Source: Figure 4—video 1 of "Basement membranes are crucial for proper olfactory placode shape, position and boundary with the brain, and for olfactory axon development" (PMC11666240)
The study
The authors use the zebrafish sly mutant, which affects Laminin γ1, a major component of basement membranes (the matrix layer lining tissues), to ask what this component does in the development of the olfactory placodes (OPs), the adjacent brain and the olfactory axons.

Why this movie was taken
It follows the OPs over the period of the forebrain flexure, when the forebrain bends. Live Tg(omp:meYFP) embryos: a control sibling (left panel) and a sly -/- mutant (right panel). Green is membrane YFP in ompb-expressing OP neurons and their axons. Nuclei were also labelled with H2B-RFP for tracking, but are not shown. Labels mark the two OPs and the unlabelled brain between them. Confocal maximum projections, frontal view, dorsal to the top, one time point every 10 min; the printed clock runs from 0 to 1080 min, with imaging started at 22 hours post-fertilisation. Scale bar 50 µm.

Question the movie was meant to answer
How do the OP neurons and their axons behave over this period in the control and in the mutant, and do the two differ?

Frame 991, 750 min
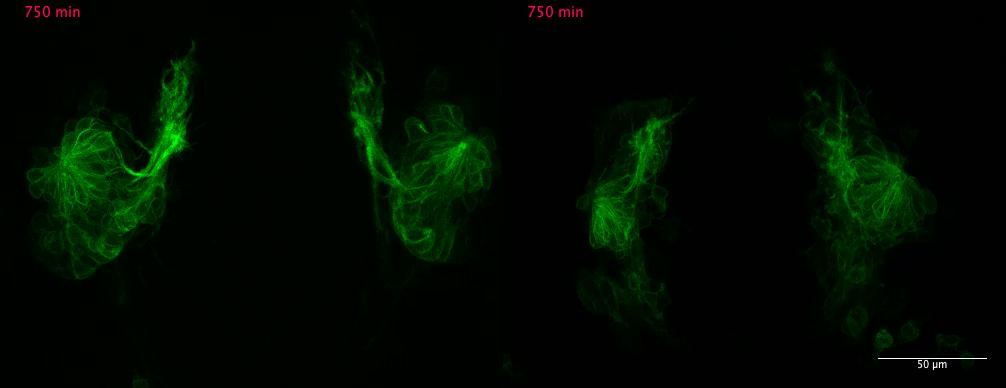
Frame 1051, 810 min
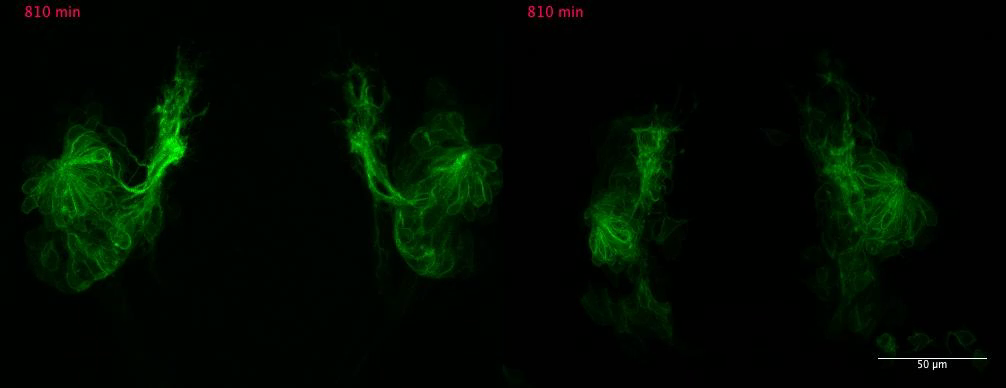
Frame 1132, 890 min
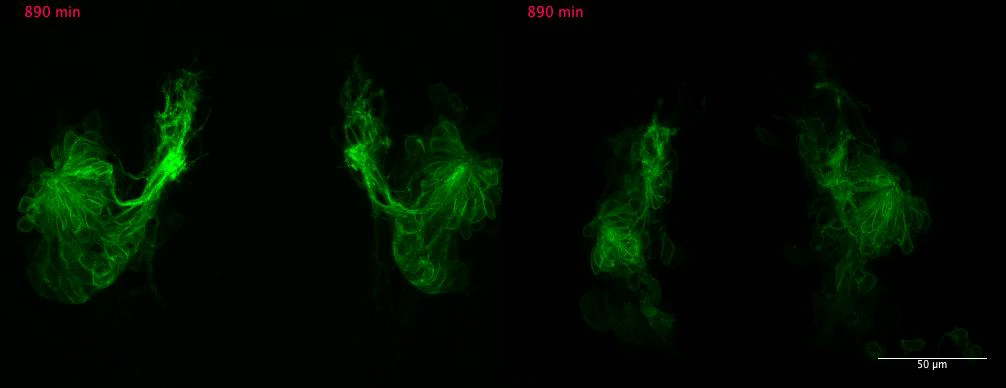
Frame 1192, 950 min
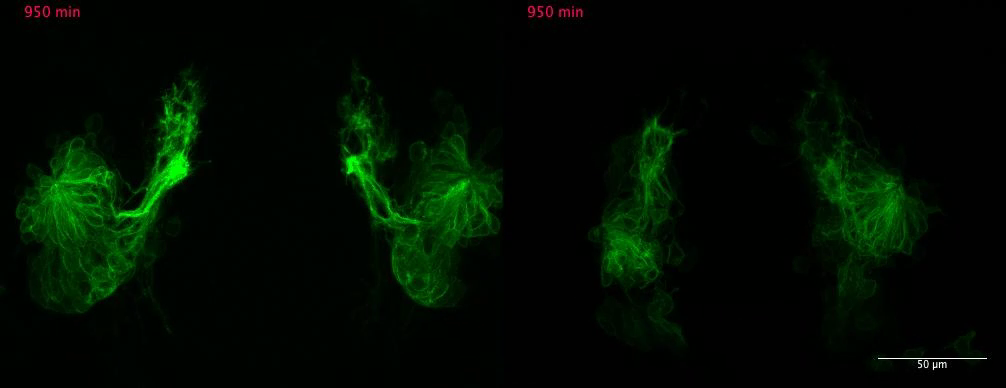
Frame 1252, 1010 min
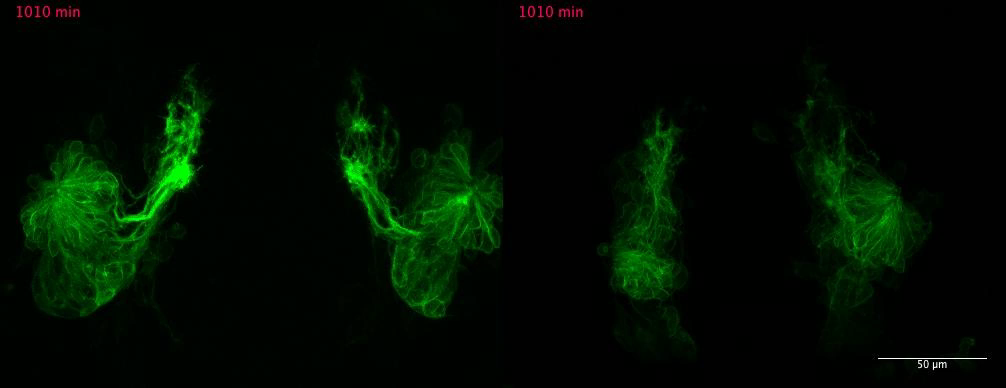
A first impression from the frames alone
Axons make a detour through a sharp ventral corner, as if threaded through a fixed exit point. Seen: axons leaving the dorsal rosette first run ventrally, turn sharply into a short bright neck, then climb dorsally in the bundle. The smooth arc at 690-760 min becomes a near-angular corner by about 870-930 min and stays so to the end. Free axons under tension should take a shorter path, so inference: something holds them at the corner, such as a small gap in the placode's basement membrane carried ventrally with the tissue, or a cell or fascicle they hook around. The mutant shows no comparable corner, which would fit loss of a matrix-defined exit, though its lack of a thick bundle could also explain this.

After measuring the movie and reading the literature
Smell-nerve fibres bend sharply on leaving the nose
In both forming noses of one normal zebrafish embryo, nerve fibres dip down, turn a corner that sharpens and sinks along with the surrounding tissue, and then climb along the brain; the low exit is already described in the paper, and what makes the corner sharpen is untested.

What could not be tested comes first: this movie has no laminin channel, depth or cutting, so a gap at the corner and tension in the axons remain untested.

The path itself is real. In both placodes of the one control embryo, axons run ventrally before climbing along the brain, dipping 13-19 um below both ends; four traces from the two placodes of the one mutant dip 0-2 um, although they have other bends. In the left control placode the sharpest turn was 45-48 degrees from about 690 to 830 min, 56 at 870 min and 92 near the end. The rise survives moving the trace ends and changing arm length, though absolute angles do not. The right placode gives only two time points, 59 then 79 degrees. The trend is not steady from the start: at about 520-610 min the left turn was already 60-70 degrees, at a junction with the bundle.

The 'fixed' exit point needs narrowing. The corners sank 33 um on the left and 37-38 um on the right. One hand-picked ventral cell region kept pace closely, but a grid of patches did not bear out a tight link: 8 of 19 ventral patches on the left and 1 of 12 on the right stayed within 4 um of the corner. Median ventral movement was similar to the corner's (33 and 37 um), with dorsal patches lagging clearly only on the left (24.5 against 33.7 um on the right). So the corner sinks broadly with the placode. The left neck, corner to knot, lengthened from 17 to 35 um; the right could not be measured. Strands bypass the corner above and below, which argues against one hole.

The detour is the route the source paper describes: a ventro-medial exit zone with laminin interruptions, often several, followed by dorsal growth (Fig. 1), in placodes moving ventrally with the brain. Mutants with a bundle exit more dorsally, and their linear matrix is lost throughout, so the mutant cannot isolate the exit as cause.

I infer, at about 50%, that the sinking exit region bends axons whose distal parts lag at the brain. The main rival is bending around unlabelled placode cells: a 36 hpf section shows a dark space inside the laminin outline and the matrix edge beside the knot, while the late corner lies 35 um from the knot. Projection could also exaggerate the angle.

Tissue movement lengthening attached olfactory axons is known earlier in development. What remains new is small: a sharpening bend and, in one placode, a longer neck. Three-dimensional laminin imaging at 32-40 hpf and cutting the neck would decide.

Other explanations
1. Axons bend around YFP-negative placode cells, the matrix gap lying further along the neck. For: the 36 hpf section shows a YFP-dark space inside the laminin outline, crossed by an axon that reaches the bundle beside the matrix edge and the knot, whereas the movie's late left corner is 34.5 um from the knot. Against: one fixed section of another embryo; the paper says fixation hides the exit/entry offset. About 30%, and it may coexist with the main explanation.

2. Fascicle adhesion (zippering). For: Y-junctions and strands joining the neck; known for mouse olfactory axons in culture. Against: the corner moves ventrally with the placode as a whole. About 10% as sole cause.

3. Projection in depth makes the sharpening. For: maximum projection, and placodes also move anteriorly. Against: both placodes; single sections at 28 hpf show the ventral course, though not the later sharpening. About 15-20% for the sharpening only.

4. The mutant lacks the detour only because its bundle is poor or leaves dorsally. Not separable: the paper finds a proper bundle in 10% of 10 mutants at 36 hpf, with a more dorsal exit. Loss of linear matrix is tissue-wide, so this mutant cannot single out the exit.

5. Neural crest cells at the brain/placode interface as obstacle. For: they are there in controls and nearly lost in sly at 32 hpf. Against: a foxd3 mutant lacking them still shows a notch between rosette and bundle at 36 hpf (one image). Under 10%.

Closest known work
Nearest: PMC11666240 (source, passages opened). Same ventral exit, matrix interruptions, dorsal climb and flexure movement. Left as new: a measured sharpening of the bend (1 full series), a corner that sinks with the placode (2 placodes), and a longer neck (1 placode).
PMC5561127 (passages opened): olfactory axons lengthen as outside forces move cell bodies away from tips attached to the brain. Same principle, earlier (coalescence), lateral, no corner.
PMC5478281 (passages opened): adhesion and tension set zipper angles of mouse olfactory axons in culture; not in an embryo.
PMC4547500 and PMC7780124 (search openings only): stretch growth of connected axons as a general idea.
PMC6637222, PMC3711043 (search openings only).

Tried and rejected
Single fixed pinhole: rejected as stated (moving corner, nested strands). My first claim that the corner moves 'almost exactly' with ventral cells: withdrawn after the grid test (8/19 left, 1/12 right within 4 um). Saturation or repeated frames: rejected. Hand placement of trace ends as cause of the sharpening: rejected for the left placode. Discarded tracks: left ventral lobe, right knot. Could not be run: matrix at the corner, 3D angle, laser cutting. Literature: no late flexure-bent olfactory fascicle seen in titles and openings.

